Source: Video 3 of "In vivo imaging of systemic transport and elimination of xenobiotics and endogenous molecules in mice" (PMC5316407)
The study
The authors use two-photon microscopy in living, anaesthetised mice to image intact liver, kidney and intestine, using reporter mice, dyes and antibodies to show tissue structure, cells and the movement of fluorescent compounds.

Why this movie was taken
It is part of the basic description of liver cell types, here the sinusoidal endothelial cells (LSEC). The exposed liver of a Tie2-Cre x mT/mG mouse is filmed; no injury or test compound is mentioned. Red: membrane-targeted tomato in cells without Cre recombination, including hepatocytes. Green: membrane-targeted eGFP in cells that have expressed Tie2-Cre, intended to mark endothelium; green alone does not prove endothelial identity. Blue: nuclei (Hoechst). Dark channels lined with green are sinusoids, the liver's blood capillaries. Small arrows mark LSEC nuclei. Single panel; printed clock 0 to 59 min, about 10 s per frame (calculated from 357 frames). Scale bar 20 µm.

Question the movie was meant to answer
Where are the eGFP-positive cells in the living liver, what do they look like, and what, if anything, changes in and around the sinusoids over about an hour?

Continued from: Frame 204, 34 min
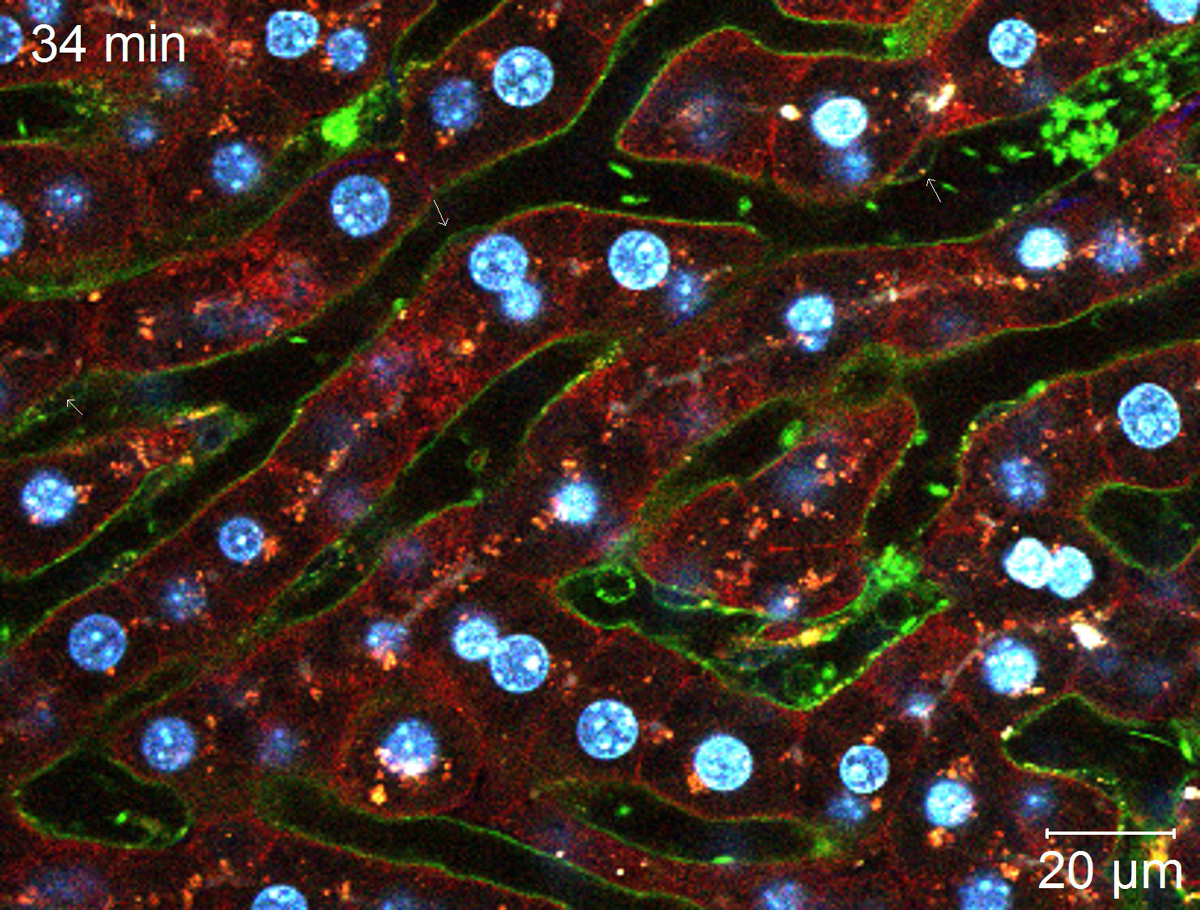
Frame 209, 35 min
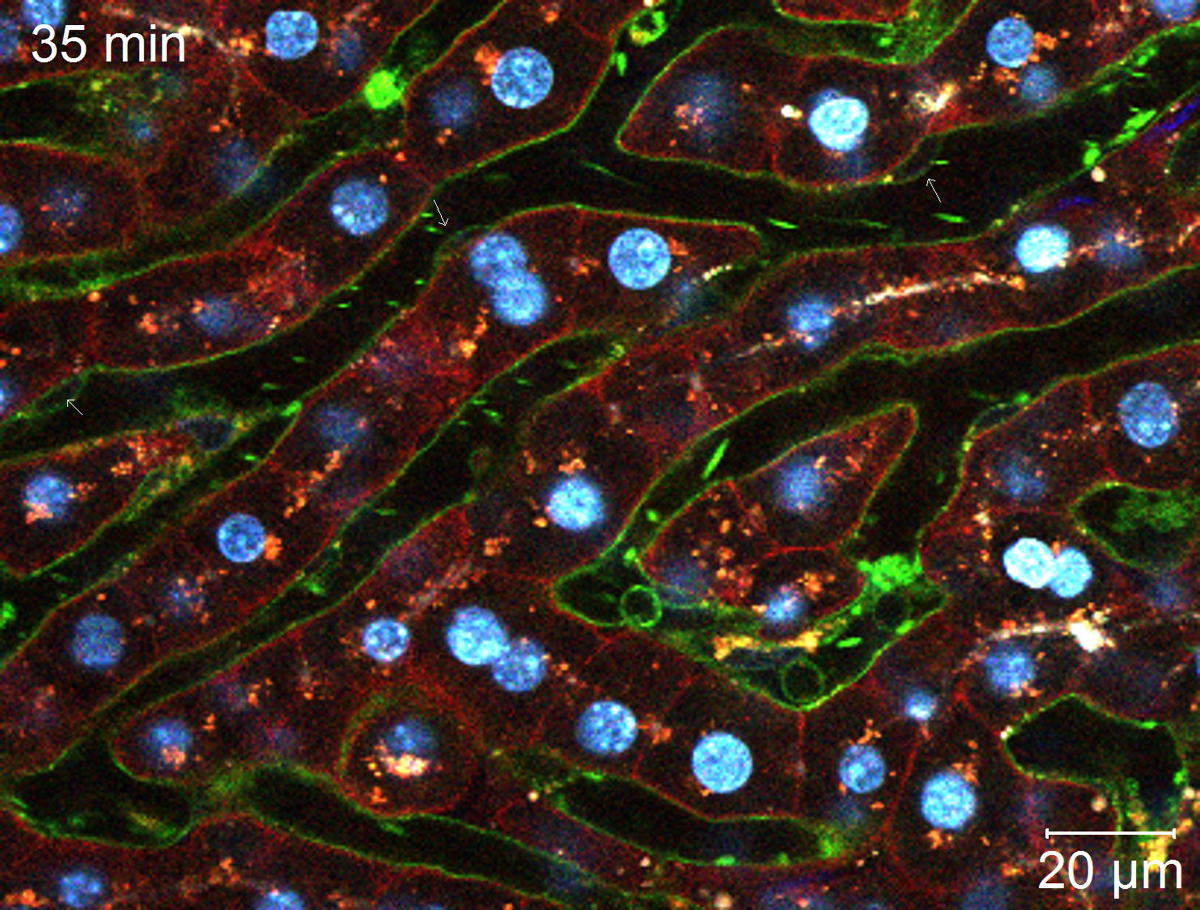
The wide upper sinusoid now clears its platelet-like clump. The loosened grains spread along the vessel, and within about 20 s most are gone. Hepatocyte nuclei stay equally sharp during this loss, so the grains did leave rather than slip out of focus. At first the nearby luminal bodies are short and rounded. Once the clump has gone they become long, thin streaks, so faster local flow probably swept it away, either by breaking its contacts or because the clump itself had been impeding flow. A few small groups stay at the wall.

At about the same time, the rimmed cell held at the sinusoid neck since 10-11 min leaves it, moves roughly 5 µm in about 20-30 s and settles across the wider lumen, perhaps nudged by the same change in flow. The compact cluster at the bend persists, suggesting firmer adhesion or shelter. The upper bright cell covers roughly 9 µm in under a minute, then rounds up, still at crawling speed.

The eGFP film at the junction thins over successive scans to a wavy fold close to the hepatocyte border, and the lumen is open. That fits obliquely cut lining, perhaps briefly lifted.

Beside the right-hand sinusoid, the bright material on the probable canaliculus stays through these focus changes, so it is not merely brought into view.

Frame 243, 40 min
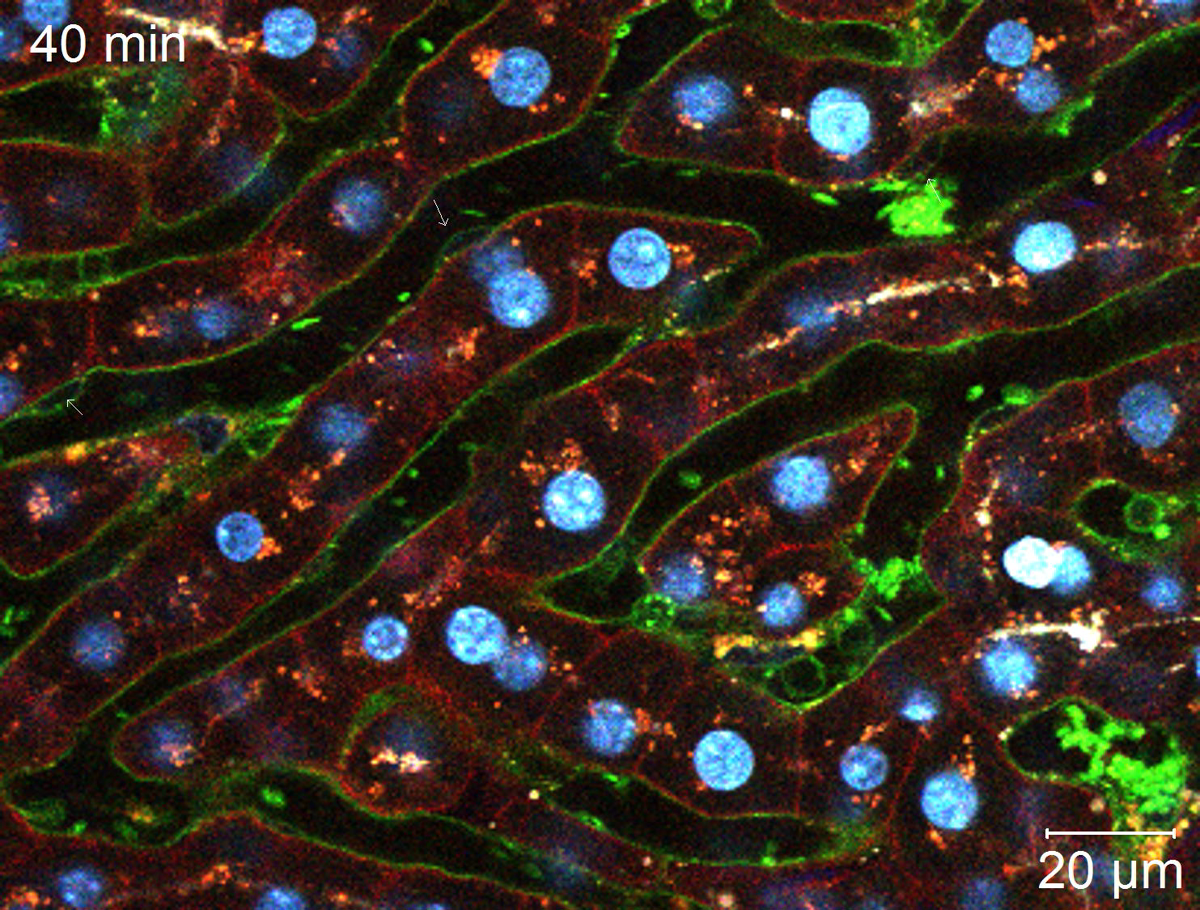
Platelet-like aggregates now appear and clear repeatedly while the LSEC lining stays put. In the lower wide sinusoid, clusters of about 10 µm slip through within 10-30 s at about 35.5, 38.5 and 39 min. From 40 min a further one stays and within half a minute becomes a branching mass over 20 µm long, so passing aggregates probably lodge and gather others. A separate clump, about 12 µm across, appears in the upper sinusoid at the same time. Nearby luminal bodies change from thin streaks to short, rounded forms, so slower flow probably helps grains collect.

The bend cluster persists, only slightly looser, so it is probably adherent. From 36-37 min, a round rimmed cell with small bright bodies beside it holds its place in the right-hand sinusoid. The upper bright cell backs up about 11 µm by 37 min, then crawls about 20 µm up the vessel by 39 min and leaves view.

Hepatocytes beside the right-hand sinusoid are changing too. One nucleus of a binucleate cell approaches detector saturation, its partner also brightens, and the canaliculus-like line next to them glows in all channels. In the authors' laser-injury film, a hepatocyte nucleus beside the burn brightens in the same way, so local hepatocyte injury is plausible here.

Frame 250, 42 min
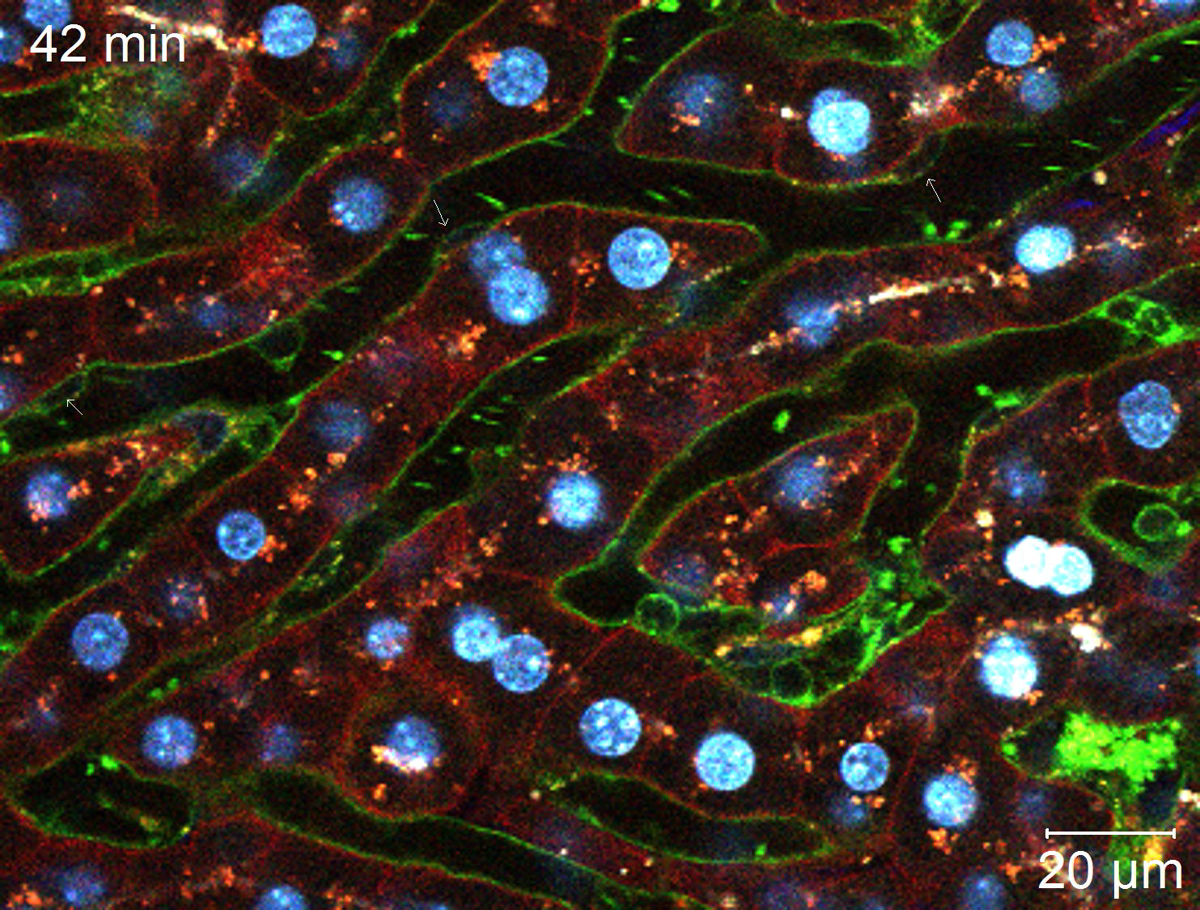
Platelet-like aggregates meet different fates in neighbouring sinusoids, so local flow and adhesion probably matter more than any liver-wide change. The upper clump barely moves for several scans, then breaks up: one scan later its grains are strung along tens of µm of the vessel, and within about 20 s most have gone, leaving a short row near the wall. It was therefore held for a while, not simply caught in passing. Focus is steady as it breaks, and thin luminal streaks follow, consistent with detachment into faster flow.

In the lower wide sinusoid, the branching mass stays and packs into a denser clump about 20 µm across. Grains may be drawing together or joining it. The bend cluster does the reverse: late in the interval, it opens into separate grains spread over about 25 µm, so its adhesion was not permanent.

In the sinusoid between them, a group of rimmed compartments appears at about 41 min, shifts a few µm, then holds: probably slowed leukocytes, or one vacuolated cell. The LSEC lining keeps its course.

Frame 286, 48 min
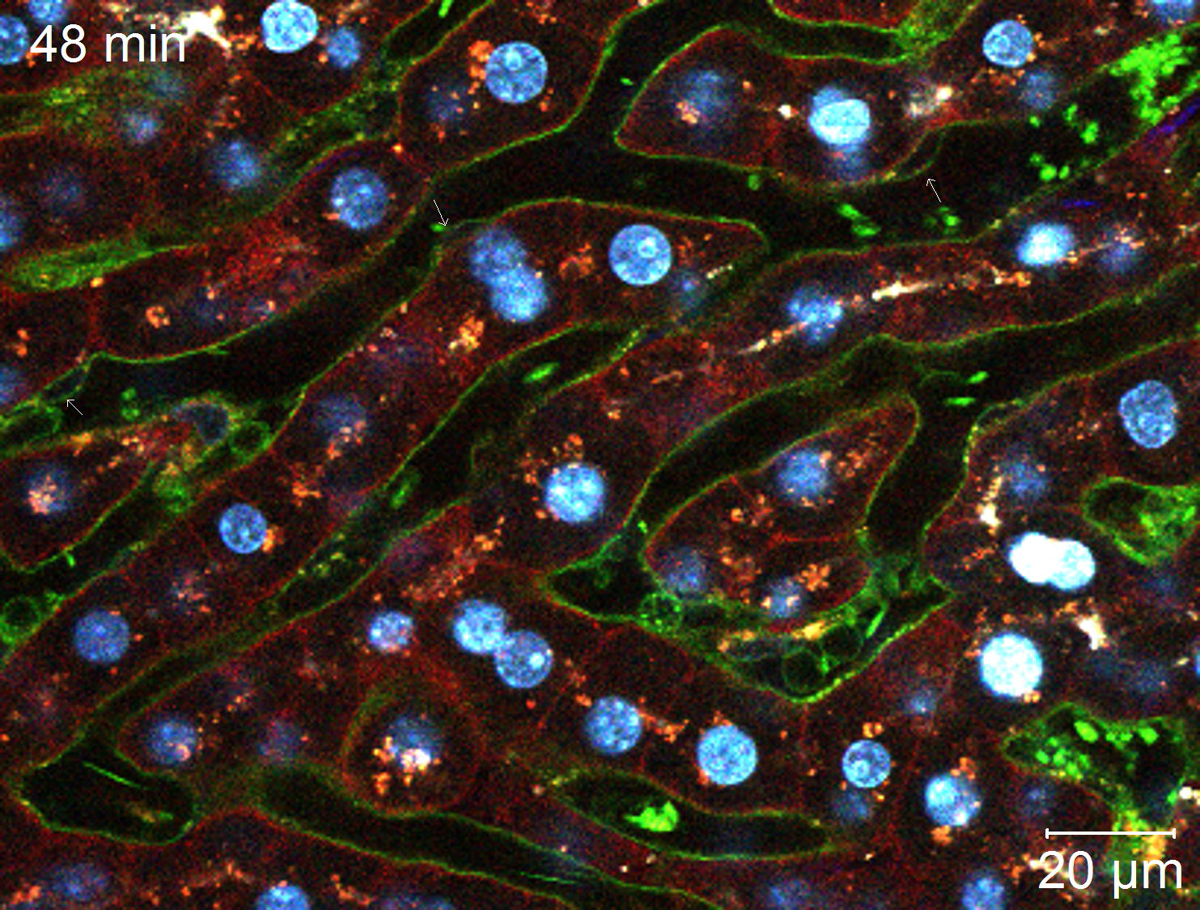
Platelet-like aggregates keep forming and loosening, each on its own schedule, so their contacts look reversible. In the lower wide sinusoid, the clump stays dense until about 46 min, then opens within 2 min into separate grains with dark gaps. In the upper sinusoid, a new clump about 12 µm across arrives or assembles within 20 s at 42 min and holds for several minutes. By 48 min it is spreading into grains, with plump separate bodies nearby, suggesting shedding into slow flow. Long thin streaks elsewhere suggest that flow differs between vessels.

At the bend, most grains clear by about 46 min, while rimmed round cells remain: probably leukocytes held independently of the platelets. In the right-hand sinusoid, bright material collects around the rimmed cell. In a lower sinusoid, a bright body that changes outline covers roughly 14 µm in the last minute, probably a crawling leukocyte.

The hepatocytes between the right-hand and lower wide sinusoids look injured. Both nuclei of the binucleate cell are now very bright, and from about 46 min so is the nucleus of the hepatocyte across the glowing canaliculus, while nuclei elsewhere stay within their earlier range. This patch lies beside several vessels that gather platelets, but which came first is not shown. The LSEC lining holds its course throughout.

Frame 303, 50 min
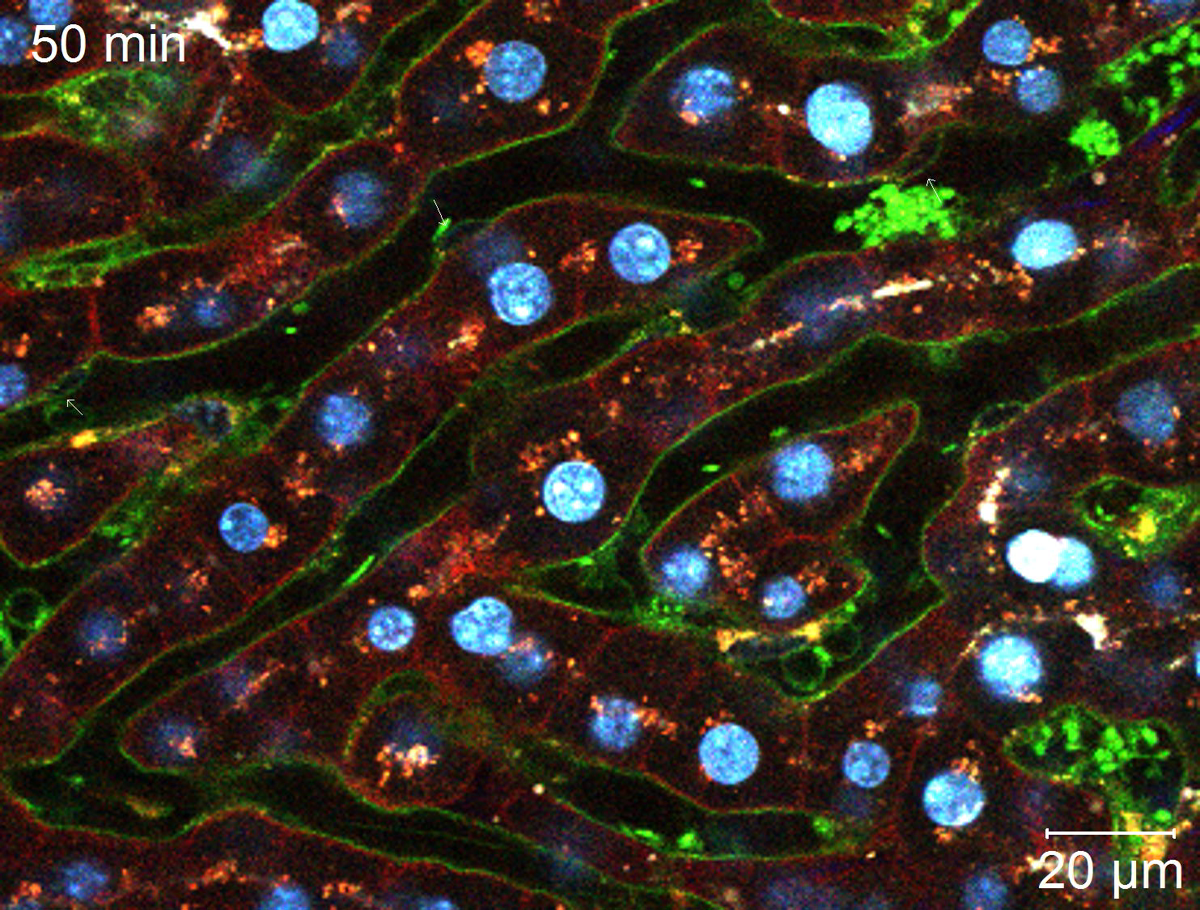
Platelet-like bodies now assemble into a new aggregate in the wide upper sinusoid, opposite an arrowed LSEC nucleus. Only a few separate bodies lie there until about 49 min. A gapped cluster roughly 11 µm long then appears, fills in, and lengthens in place to about 19 µm by 50 min. Growth over about a minute at one site favours successive capture over a ready-made clump drifting into the plane. Grains shed from the loose mass farther along the vessel may supply it, but flow direction is unclear. The neighbouring mass also leaves a compact cluster that persists. The new clump's ragged final edge could mean early loosening or the late focus shift.

In the lower sinusoid, the bright body elongates, moves about 11 µm in a minute, then leaves view, compatible with crawling. In the right-hand sinusoid, next to the bright-nucleus hepatocyte, rimmed compartments remain and a granular body carrying both eGFP and tomato-channel signal becomes conspicuous by 50 min. It may be autofluorescent or ingested material in a phagocyte, though overlap cannot be excluded. The lower-right mass stays loose, and the LSEC lining is unchanged.

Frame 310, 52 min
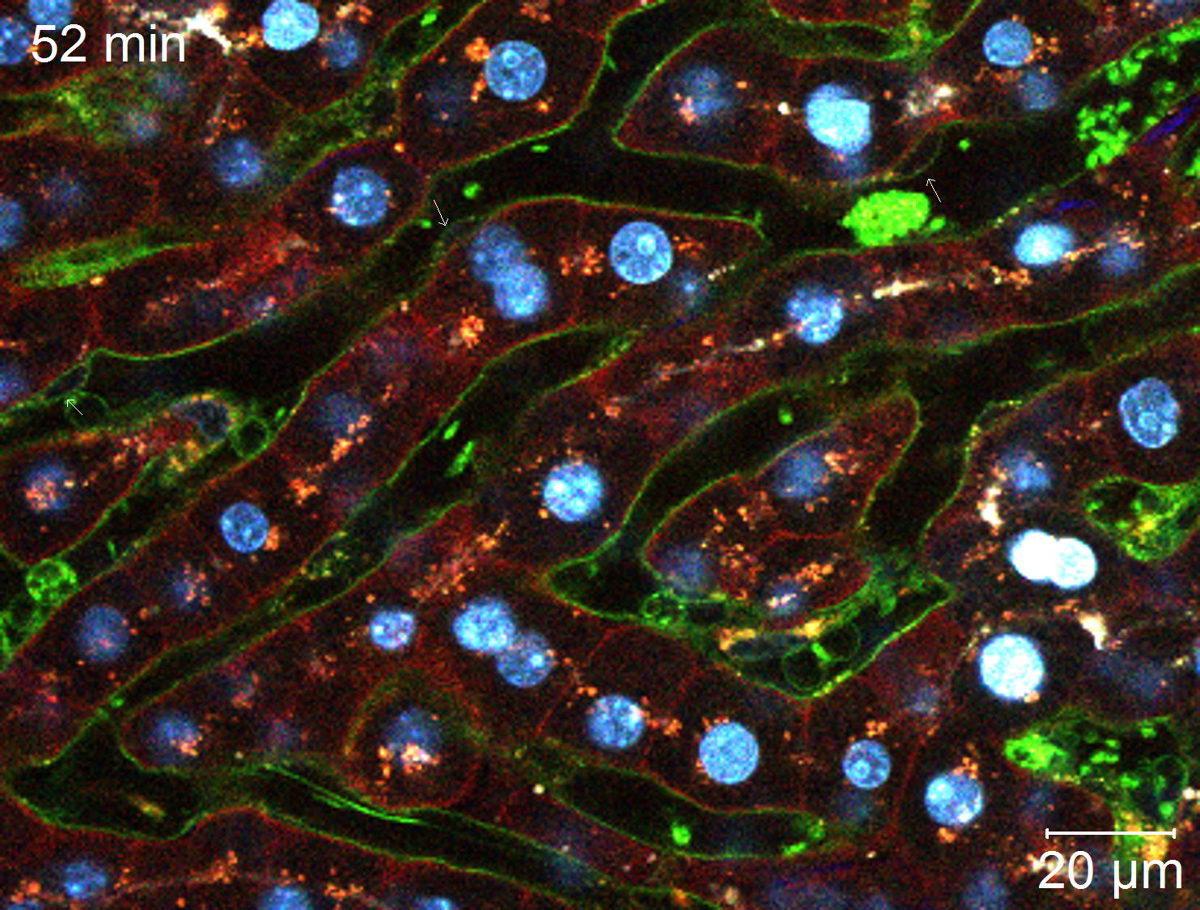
The platelet-like aggregate opposite the arrowed LSEC nucleus is now consolidating. Over about a minute its ragged, grainy mass closes its gaps and shrinks from about 19 to 13 µm, ending as a smooth oval at nearly the same place. Platelets elsewhere pull aggregates tight with actomyosin, so contraction is a plausible cause, although loss of outer grains and a focus shift could also contribute. The earlier ragged edge therefore did not mark lasting loosening.

Neighbouring aggregates again behave differently. Farther along that sinusoid, the compact cluster opens into separate grains, so compaction is local, not liver-wide. In the lower wide sinusoid, a bright body about 9 µm across with dark internal gaps now occupies one end, where there were loose grains: probably a leukocyte settling there, or grains drawing together.

At the bend, the two rimmed cells hold position even as long parallel streaks briefly pass beside them. Blood probably still flows there, which favours adhesion over stagnation as what holds them. The LSEC lining keeps its course; newly clear hepatocyte nuclei reflect focus.

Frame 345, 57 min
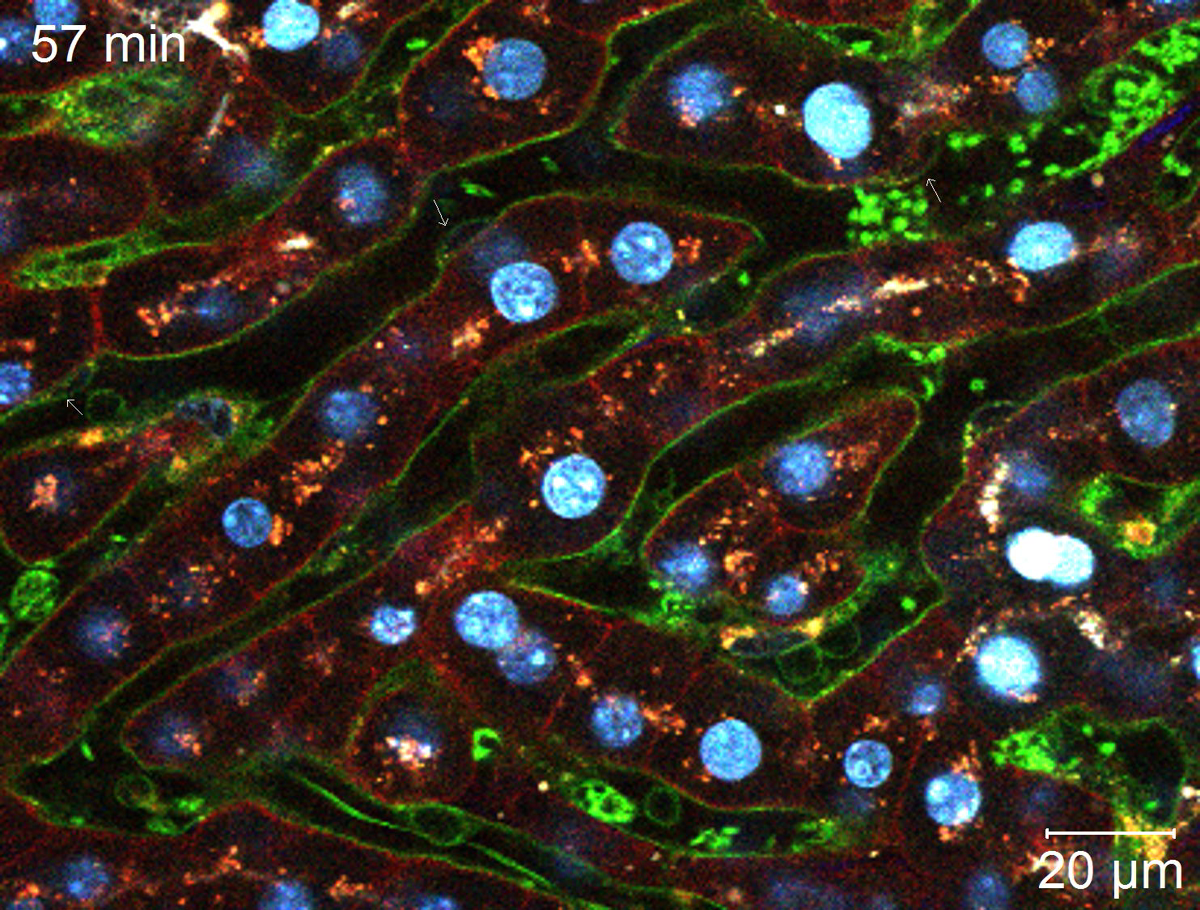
The aggregate opposite the arrowed LSEC nucleus is now coming apart, so its consolidation was brief and without a lasting lock such as dense fibrin. Within a minute the smooth oval loosens to about 20 µm. From 54 min a gapped core holds its place while plump grains fill the lumen toward the neighbouring mass, and by 57 min the core itself is separate grains. The loosening shows at 54 min even with hepatocyte nuclei focused much as at 52 min, so it is probably real. Rounded grains suggest slow flow; some may come from the neighbouring mass. In the last half-minute a large eGFP cell with looping membrane folds appears within that mass, probably a leukocyte.

In the lower-right sinusoid, grains thin out while the bright body at one end stays, stretches to about 12 µm and shows oval dark gaps. This lasting outline favours a spread leukocyte over a platelet patch. Rimmed cells persist at the bend.

In the lower sinusoid, bright material collects from 53 min. By 57 min a gapped bright body about 9 µm long lies beside a thin-rimmed round cell: probably leukocytes, though the bright one could be a small aggregate. The LSEC lining keeps its course.

